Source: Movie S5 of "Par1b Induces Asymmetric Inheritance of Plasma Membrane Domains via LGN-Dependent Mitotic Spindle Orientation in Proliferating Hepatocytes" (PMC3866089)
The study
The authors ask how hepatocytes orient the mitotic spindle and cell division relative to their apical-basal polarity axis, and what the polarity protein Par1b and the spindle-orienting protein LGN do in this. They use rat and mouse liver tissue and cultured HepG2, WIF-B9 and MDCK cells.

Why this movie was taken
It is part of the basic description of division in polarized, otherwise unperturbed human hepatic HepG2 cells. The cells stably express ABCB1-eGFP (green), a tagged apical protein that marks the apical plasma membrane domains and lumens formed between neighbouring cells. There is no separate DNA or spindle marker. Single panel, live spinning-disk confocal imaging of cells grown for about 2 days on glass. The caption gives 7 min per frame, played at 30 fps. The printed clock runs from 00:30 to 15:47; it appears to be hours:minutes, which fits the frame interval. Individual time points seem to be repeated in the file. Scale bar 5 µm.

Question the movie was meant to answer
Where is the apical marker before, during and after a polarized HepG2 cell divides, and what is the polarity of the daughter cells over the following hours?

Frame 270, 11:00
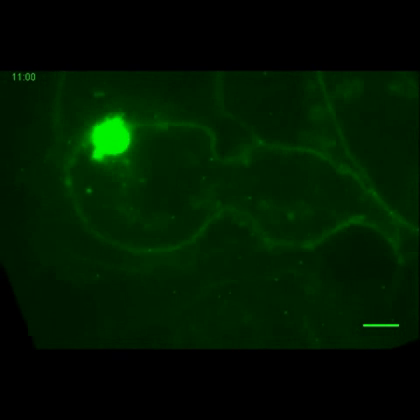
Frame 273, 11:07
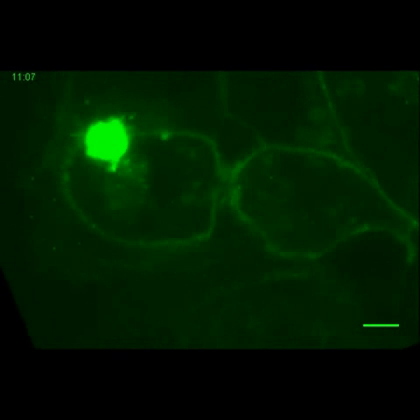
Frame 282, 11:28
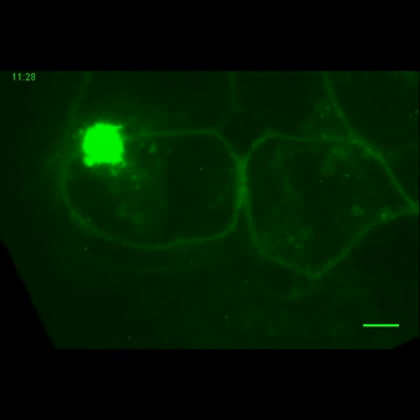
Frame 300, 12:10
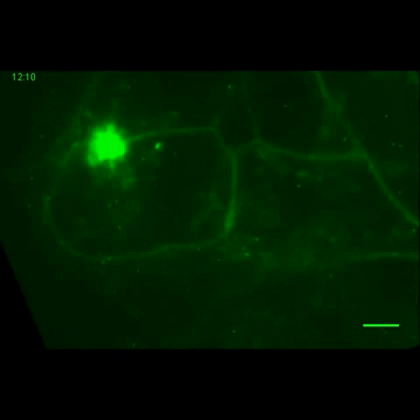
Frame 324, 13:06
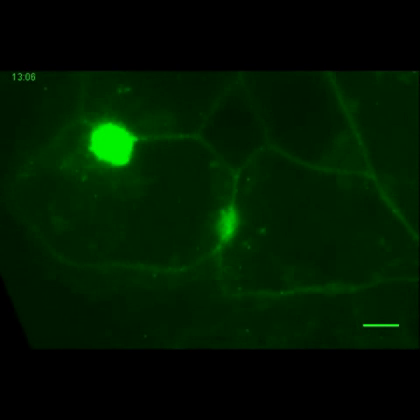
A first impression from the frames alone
The new apical domain forms several micrometres from where the furrow appeared to close. The residual link at 11:07 lies near what becomes the upper part of the join. Relative to the inherited lumen, the ABCB1 bead at 12:38 and the patch at 13:06 lie roughly 5 µm lower. The upper end of the join moves little while its lower end lengthens, so the domain seems to sit in later-added contact rather than at the first point of touch. If the midbody marks the site, as in MDCK cells, it must have moved along the join or been carried by asymmetric zipping. Otherwise another cue placed the domain. The notes invoke the midbody without comparing positions.

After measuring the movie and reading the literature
New liver-cell lumen forms away from furrow closure
In one filmed division of a liver-derived cell (1 of 1), the surface that the two daughters build together appears about 6–8 µm from where, in the imaged plane, the cell pinched shut; what moves or chooses the site was not tested.

What could not be tested comes first. This is one division in one cell (1 of 1), in one optical plane, without a midbody marker; five other movies offered no second case. The position is seen; the cause is not tested.

A HepG2 cell carrying a labelled apical protein divides; one daughter keeps the old lumen, and the sisters then make a new apical patch on their shared wall. The first reader noticed that the patch is not where the furrow appeared to close. In this plane that is correct. From the inherited lumen, whose position is stable, first contact lies 31.5 px away along the join direction at 11:14; the bead at 12:38 is at 83.6 px and the patch at 13:06 at 86.4 px. The shift is about 8 µm, or 6–6.5 µm with cautious starting points. Drift does not explain it: within the left daughter's own extent the position changes from 0.39 to 0.73, although respreading contributes part.

The interpretation is only partly supported. The brightest spot on the join starts at the closing point and ends at the lumen site, y 175, 183, 190, 200, 207, 208, then 200, 199, and a step to 224. It stays about 2.6 µm inside the lower end. If it is one material mark, contact was gained mainly above it and the mark was carried downwards, the reader's own option of a carried midbody; the domain need not lie in later-added contact.

Much speaks against reading it as one object. The early spot is only 1.1–1.3 times the join median; a second, weaker spot sits near the upper end in early frames; brightness dips at 12:17–12:31 before true apical growth; and the 25 px step at 12:03–12:10 coincides with tilting of the join. Tracking the lower end (r = 0.98, with hand-read vertices and a shared trend) fits an edge-set site just as well. A midbody out of plane is also possible. I put the carried site at about 0.4, the edge at 0.3 and the plane at 0.25.

The paper uses this film for Fig 4C and states that the domain forms 'at the site of cytokinesis'; its stills skip the moving interval and no position is measured. Its model draws the lumen at the abscission site. Nearest known is midbody migration to the apical midline in worm gut, then displaced midbodies in PRL-3 MDCK cysts. The hepatic study by Wang et al. (2014) could not be opened. What is left as new is one measured offset: in this cell, 'site of cytokinesis' fits the wall, not the visible closing point.

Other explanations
(1) The focus is only doubled or tilted membrane at the advancing lower edge, and the apical site is chosen there independently of the bridge (the first reader's 'another cue'). For: constant distance to the lower edge; dip before true apical growth; a weaker similar spot near the upper end in early frames, as an end effect would give. Against: the upper spot fades while the lower one stays; the site lies 2–4 µm inside the edge. About 0.3. (2) Three-dimensional effect: closure in this plane is not the true midbody, and tilt of the join brings it into view lower down. For: lower end moves from x 234 to 223 at 297–306, right daughter blurs from 288, step at 297–300, single plane. Against: join outline continuous; sharpness flat, which is weak evidence. About 0.25. (3) Whole-cell drift, respreading or registration. Lumen moves 1–3 px and the fraction in the left daughter still goes 0.39 to 0.73; the daughter's lower cortex does move from y 237 to 262, so respreading contributes part. About 0.05. (4) Saturation or repeated frames: rejected; repeats are triples and the join is not saturated before 324.

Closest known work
Nearest opened: PMC6983721 (passages): C. elegans E8 gut cells furrow symmetrically, make a central midbody, and it migrates to the nascent apical midline in about 30 min before abscission. Same: displacement of the division remnant to the apical site. Differs: worm gut, labelled midbody, pre-patterned midline. PMC5117205 (opened): in MDCK cysts the post-mitotic midbody stays central in control-like PRL-3-C104S cysts, but active PRL-3 shifts it to the lateral membrane and a patch identified as an apical initiation site forms around it. Differs: perturbed kidney cells. PMC7062744 (opened): zebrafish bridges placed at the rosette centre seed the lumen. PMC4822036 and PMC5715026 (opened): cytokinetic bridge sets lumen site in kidney cells; no displacement in the passages read. PMC8637150 (opened): cites Wang et al. 2014 J Cell Sci for Par3 and ZO-1 at the midbody in hepatic Can 10 cells; notes hepatocytes can polarize without division at the contact centre. Wang et al. was not found in the open corpus and was not read; it may contain this. PMC4976216 seen in search only. Left as new: an in-plane offset of 6–8 µm in one HepG2 cell.

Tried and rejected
Whole-cell drift or registration as the main cause (stable lumen reference; normalised to left daughter). Saturation or repeated frames. Loss of focus could not be rejected: sharpness is flat but there is one plane. The first reader's inference that the domain must lie in 'later-added contact' is unproven, since if the focus is a material mark the gain lies mainly above it. My earlier statement that there is no matching focus at the upper end was too strong: a weaker one is present in early frames. Looking for a second case in five other movies: none usable.

